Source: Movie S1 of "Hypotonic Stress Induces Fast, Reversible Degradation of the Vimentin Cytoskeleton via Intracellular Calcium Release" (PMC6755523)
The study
The authors expose cultured COS-7 cells, a common fibroblast cell type, to hypotonic stress (half-strength HBSS buffer or pure water) and examine the three cytoskeletal systems (actin filaments, microtubules and vimentin intermediate filaments), mostly by super-resolution microscopy of fixed cells.

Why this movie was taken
Fixed cells give only single time points, so living cells were filmed to follow vimentin over time during treatment with pure water. The cells were transfected 24 h earlier with vimentin tagged with the fluorescent protein mEos3.2, imaged in its green emission; grey level shows where the tagged vimentin is. Single panel, wide-field epifluorescence (not confocal, not super-resolution), 60x water-immersion objective. 14 frames, one every 30 s; the printed clock runs from 0 to 390 s. Scale bar 10 µm. The exact moment of water addition relative to 0 s is not stated in the text available. No other structure is labelled.

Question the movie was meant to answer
Does the distribution or organisation of vimentin in living cells change during water treatment, and if so, how and when?

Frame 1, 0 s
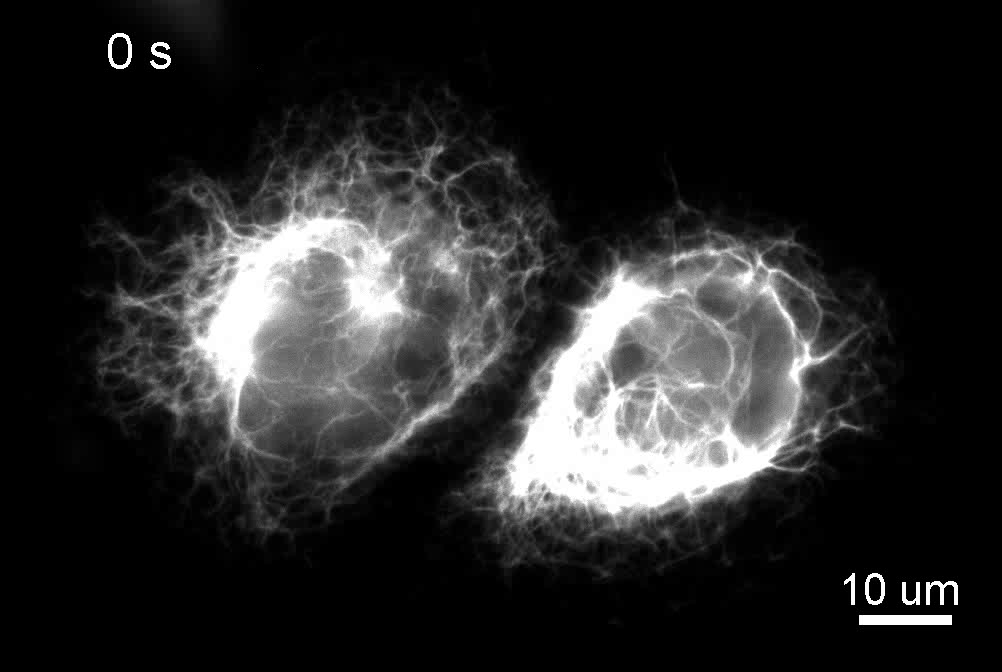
These two COS-7 cells carry a vimentin network, which normally surrounds the nucleus as a cage and extends outward along microtubules. Vimentin tetramers assemble into roughly 10 nm, non-polar filaments that are very extensible, and linkers such as plectin tie them to actin and microtubules, so the network helps position organelles and resist large deformation. Pure water should drive water into the cells, stretching the membrane and cortex and diluting the cytoplasm. Because vimentin assembly in vitro depends on ionic strength, the network could be pulled, displaced, or partly disassembled.

At 0 s the network is still filamentous in both cells. The left cell keeps a dense crescent beside its probable nuclear region and a fine mesh spreading toward its periphery. In the right cell, vimentin is gathered into a thick, nearly closed ring, with strands crossing the enclosed region, probably above or below the nucleus, and sparser filaments outside. Smooth-edged, vimentin-poor compartments bounded by filaments are probably nuclear lobes or vacuoles, but neither is labelled. The haze between strands may be out-of-focus filaments or unassembled vimentin. Since the time of water addition is unknown, this may not be an unstressed baseline, and tagged-vimentin overexpression could contribute to the bundling.

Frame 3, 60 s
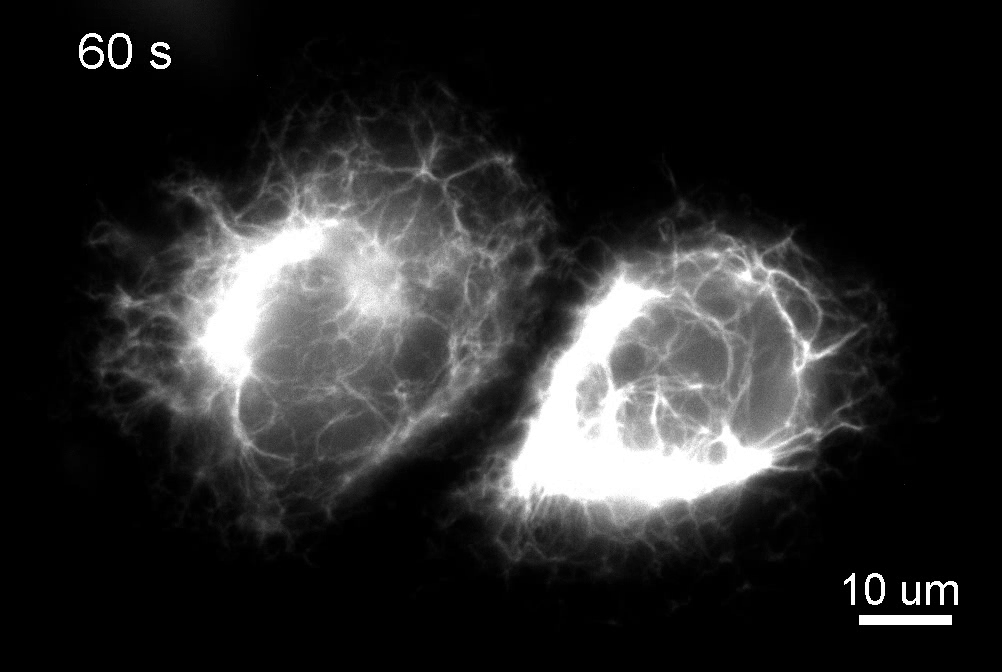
Water entry is probably beginning to deform the vimentin network while leaving most of it assembled. In the left cell, the fine mesh on the far side of the nuclear region opens into larger meshes, and filaments straighten around a star-shaped node, as if slack strands are being pulled taut between cross-linked points. This is already evident by 30 s and clearer by 60 s. In the right cell, short strands running outward from the thick ring also look straighter and more parallel.

Meanwhile, the left cell's dense patch beside the nuclear region and its edge bundle become diffuse, small gaps within the right cell's ring fill in, and the length of strand that can be resolved falls by about a quarter in both cells. Cells growing taller would lift filaments out of focus and produce this blur; release of subunits would do so too, although saturation hides the ring's interior. The network's outer limits barely move, but vimentin does not mark the plasma membrane here, so swelling of the cell itself, sideways or upward, cannot yet be judged. Individual strands and nodes persist, arguing against wholesale disassembly so far.

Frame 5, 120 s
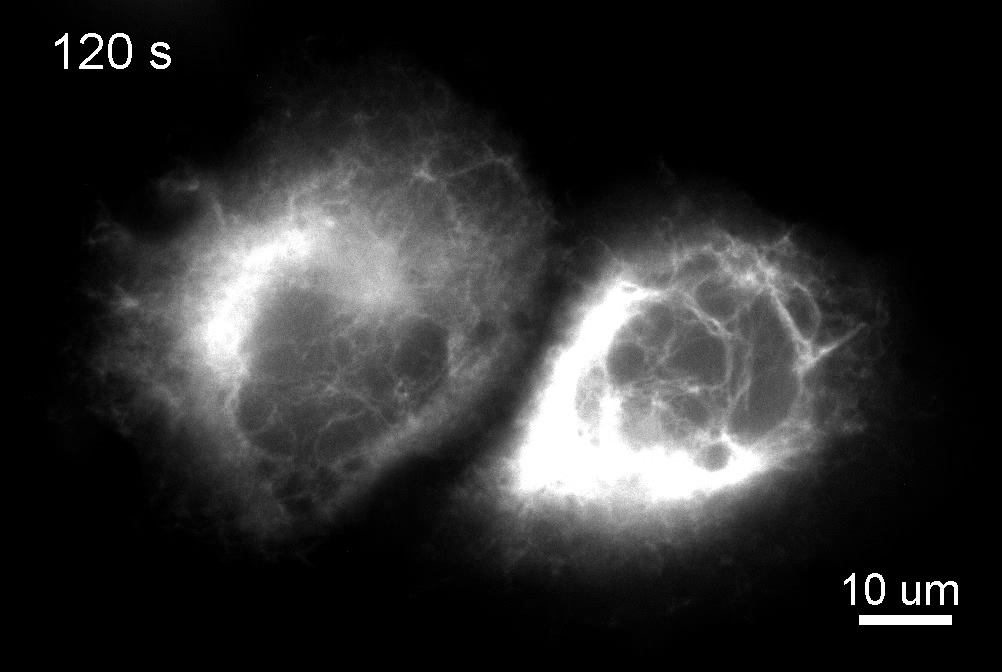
The vimentin network is now losing its filamentous order, probably because water entry has diluted the cytoplasm enough to destabilise filaments as well as stretch them. The loss continues the earlier fading: it is already clear at 90 s and faster by 120 s. In the left cell, most of the mesh fades into haze, leaving a faint node with one obvious spoke, and the dense crescent shrinks. In the right cell, fine filaments outside the ring blur away and strands across the enclosed region become faint and patchy, while the thick ring persists, perhaps because bundling protects it.

A soft haze also begins to spread beyond the old network margin in both cells, which filaments lifted out of focus would not readily produce; it suggests that freed vimentin is reaching cytoplasm that held few filaments. Swelling may add blur, but compartment edges and some strands remain sharp, so defocus alone is a weaker explanation than before. Total vimentin signal is steady, giving no sign of massive leakage. Subunits or short fragments would both look diffuse here; calcium-activated proteolysis is another possibility. A round vimentin-poor compartment within the lower part of the ring looks larger, consistent with a swelling vacuole, although receding saturation around it also exposes more of it.

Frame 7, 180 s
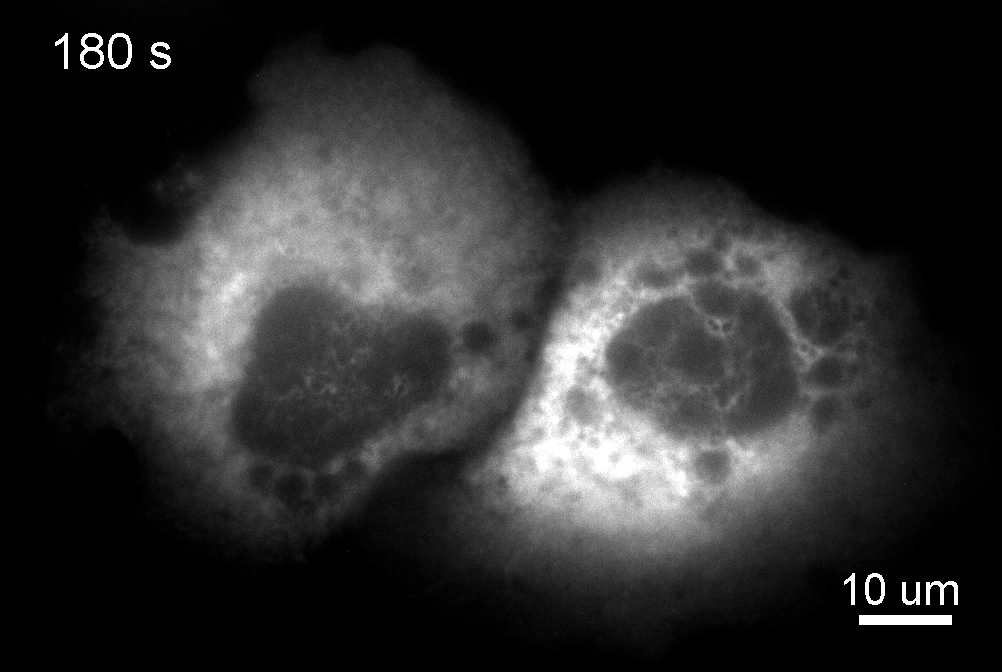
Most of the vimentin network has now come apart into a diffuse cytoplasmic pool. By 150 s the left cell has lost nearly all its mesh and the right cell's ring is softening; by 180 s that ring is grainy haze, so bundling only delayed its loss. Strands over the nuclear regions break down into short, curly remnants, and a few thicker strands persist between vacuole-like compartments beside the right cell's nucleus.

Vimentin signal now fills smooth-edged peripheral areas beyond the old network. The edge of a lobe of the left cell advances by roughly 3-4 µm after 120 s, because the cytoplasm bulges, because the pool reaches a thin margin that held no filaments, or both. Mobile subunits or short fragments would spread this way, and defocus alone fits poorly because nuclear and vacuolar edges stay sharp. The dense zones dim but the summed signal does not fall, so vimentin is being redistributed rather than bleached or lost. Each large dark region now looks like a single nucleus, so many inner compartments were probably just meshes over it; its continued darkness suggests the pool is largely excluded.

Dilution of salts remains the likeliest cause. In other COS-7 cells carrying this tag, water dispersed the network in about 2-3 min and isotonic medium brought fibril-like foci back within seconds, too fast for rebuilding after proteolysis (PMC11257561). The movie itself does not test this.

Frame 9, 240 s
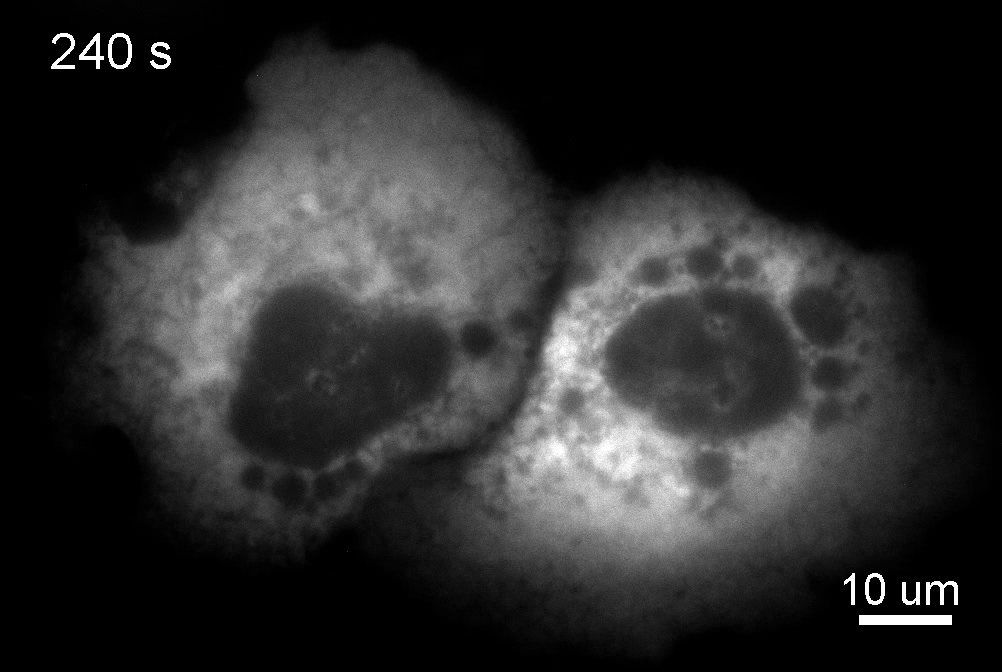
The last filamentous remnants are being lost, and the vimentin pool is evening out through the cytoplasm. Most strands over the right cell's nucleus and between its neighbouring vacuoles have faded by 210 s; by 240 s, a few small curls or rings remain over both nuclei, perhaps resistant fragments or aggregates. The right cell's dense perinuclear zone dims while its outer cytoplasm brightens, so redistribution explains this better than bleaching or leakage alone.

The diffuse pool now acts like a volume marker, outlining vimentin-free structures as dark spots and short threads, probably vesicles and mitochondria. Vacuoles look rounder and more distinct, through swelling, loss of overlying filaments, or both; the large one beside the right nucleus may also reflect fusion. Both nuclei still exclude the pool, consistent with tagged tetramers or larger fragments being too big to cross nuclear pores passively. The nuclear outlines barely change despite losing the visible cage, so it is not needed to hold their shape over this interval.

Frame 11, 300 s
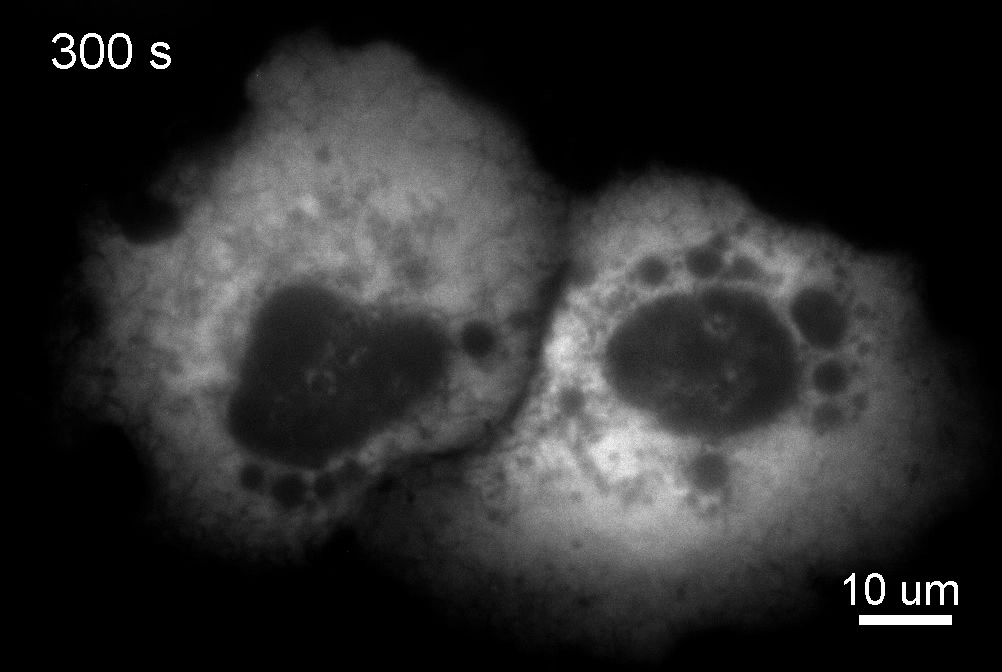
Disassembly is nearly complete and the system is settling: the vimentin pool keeps evening out, with no sign of filaments reforming. In the right cell, the bright, grainy zone beside the nucleus softens and contracts, probably as the last dense material disperses and small organelles shift within it. The lower curl over that nucleus fades to faint specks by 300 s, while the upper ring-like remnant and those over the left nucleus persist. These survivors may be unusually stable fragments or aggregates.

Cell outlines and nuclear size barely change, and most large vacuoles hold their size, so visible swelling has slowed, though height cannot be judged. One vacuole above the right nucleus loses its round outline, perhaps deforming or moving out of focus. Both cells retain a strong cytoplasmic signal and both nuclei still exclude it, arguing against gross membrane rupture or free entry of the pool into the nucleus. If water remains outside, continued low ionic strength could prevent reassembly.

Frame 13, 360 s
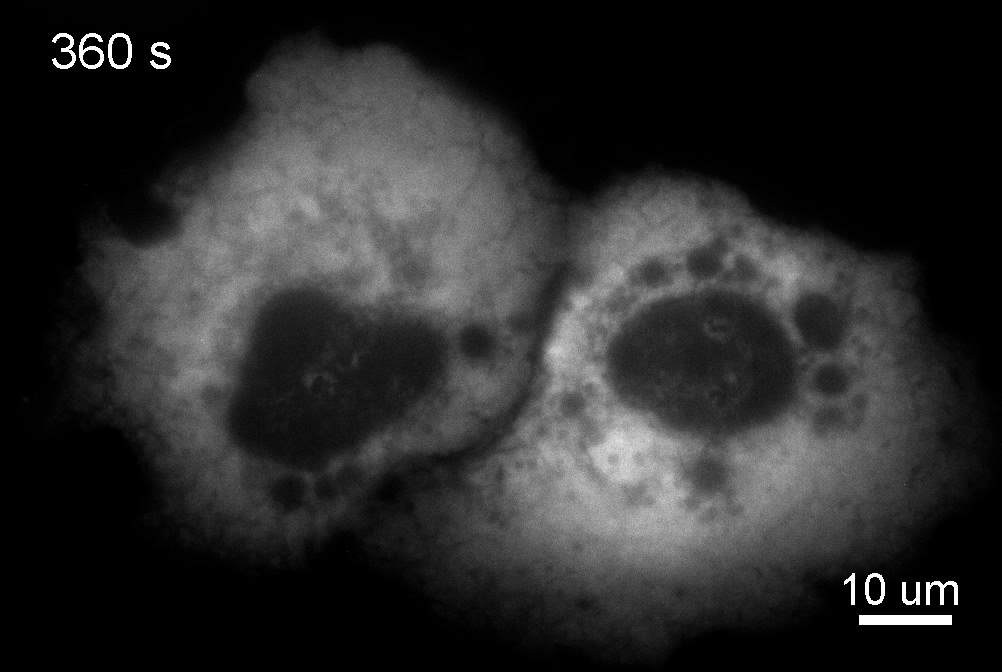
The vimentin pool is now close to a disassembled plateau: it keeps evening out, and no filaments reform. In the right cell, the dense zone beside the nucleus shrinks to a smaller, smoother patch and its contrast with the outer cytoplasm falls, as expected if the last concentrated material is dispersing by diffusion. Small organelles excluded from the pool still shift within it.

The curl low over the right nucleus is visible again, and the other nuclear remnants look crisper while several vacuole edges soften. The focal plane has probably moved relative to the cells, so the curl's earlier fading was at least partly defocus, not dissolution. These remnants therefore seem to resist disassembly, perhaps as aggregates. The end vacuole below the left nucleus disappears between 330 and 360 s; it may have moved out of focus, collapsed or fused. Both nuclei still exclude the pool and cell outlines hold, so gross rupture remains unlikely.

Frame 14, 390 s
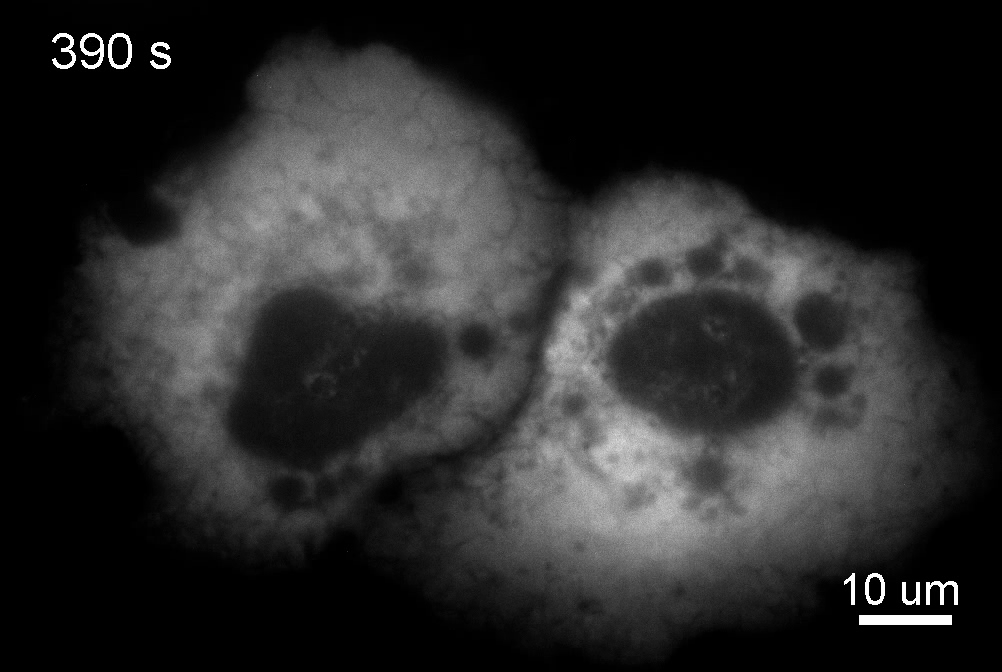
The vimentin system has reached its disassembled plateau: between 360 and 390 s the diffuse pool evens out very slightly further and no filaments re-form. In the right cell, the concentrated patch below and beside the nucleus dims a little, while vesicles and thread-like organelles, perhaps mitochondria, shift within the pool. The curl- and ring-like remnants persist over both nuclei, supporting the idea that they are a small, resistant fraction. The end vacuole lost from below the left nucleus does not return even though the focus has softened again, and its neighbours have not obviously enlarged, so fusion with them looks less likely than collapse or movement. Nuclei, the other large vacuoles and cell outlines hold, and the nuclei still exclude the pool.

Across the movie, the network loosens and straightens from 30 s, loses resolvable strands progressively, with most gone by 150-180 s, then slowly disperses. Progressive collapse to a plateau fits filaments destabilised by falling ionic strength, possibly aided by stretch. In other work, lowering ionic strength without osmotic swelling, by permeabilising cells in a low-salt medium, also disassembles vimentin, whereas permeabilising at normal ionic strength does not (PMC11257561). This movie alone cannot separate this from proteolysis, distinguish subunits from short fragments, or show whether restoring salt would rebuild the network.

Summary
Vimentin filaments normally cage the nucleus and spread through the cytoplasm, helping cells resist large deformation. At 0 s both COS-7 cells have extensive filaments, with a dense crescent in the left cell and a thick ring in the right. By 60 s some strands straighten and the meshes open, consistent with early swelling, and about a quarter of the resolvable strand length has gone. Loss then continues progressively to 150-180 s: fine mesh goes first, and the right cell's ring outlasts it. From about 120 s a diffuse pool spreads past the old network margin while total vimentin signal holds steady, so vimentin is redistributed rather than lost. By 240 s it fills the cytoplasm and is excluded from nuclei and vacuoles. It then evens out until 390 s, without visible reassembly.

The movie cannot choose a mechanism. Other work favours dilution of salts: in COS-7 cells with the same tag, vimentin disperses in water within about 3 min and starts reassembling within seconds of returning to isotonic medium, and low ionic strength without swelling is enough to disassemble it (PMC11257561). Calcium-activated proteolysis has also been proposed. Calpain-dependent cleavage does occur in water-treated fibroblasts, but in unaffected control cells fragments appeared only at 8 min (PMC9664965), so it may follow or add to disassembly. Stretch may assist either process.

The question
Yes: tagged vimentin changes from a filamentous network to a largely diffuse cytoplasmic pool. Loosening is visible by 30–60 s, loss of order is evident at 90 s and marked at 120 s, most filaments are gone by 180 s, and 240–390 s approaches a plateau. The movie answers clearly whether, and on its own clock when, organisation changes. It answers how only partly: sharp nuclear and vacuolar edges and the spread beyond the old network argue against defocus alone, but subunits and short fragments look alike, and no mechanism is tested. Delay after water addition is unknown. Only two overexpressing cells are shown, without an untreated control, so the causal role of water is inferred.

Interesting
1. Curl- and ring-like remnants persist over both nuclei from 240 to 390 s. They may be resistant aggregates, or vimentin held in nuclear-envelope folds. Aggregates outlasting filaments in water have been seen in giant axonal neuropathy fibroblasts (PMC9664965), though those cells accumulate vimentin abnormally. Persistence is fairly certain; identity is not. Confocal imaging with a lamin marker, endogenous vimentin staining and photobleaching recovery would test this.

2. Nuclei keep their outlines and exclude the pool after losing the visible cage; by 390 s the signal over the left nucleus is about a quarter of that in nearby cytoplasm. A tagged monomer is already about 80 kDa, so exclusion weakly argues against abundant small, freely diffusing mEos3.2 fragments. Single-molecule diffusion after similar treatment gave an average of about ten vimentins per particle (PMC11257561), which would also be excluded. Exclusion is clear; particle size here is a guess. Immunoblots for vimentin and the tag, plus fluorescence correlation spectroscopy, would measure it.

3. The left cell's mesh disappears before the right cell's dense ring. Bundling or higher expression may delay breakdown, or dilution may proceed more slowly in that cell. The order is clear, but two cells cannot explain it. Filming many cells with graded or endogenous-level expression, a volume marker and a calcium indicator, with and without calpain inhibition, then restoring isotonic medium, would separate these possibilities.

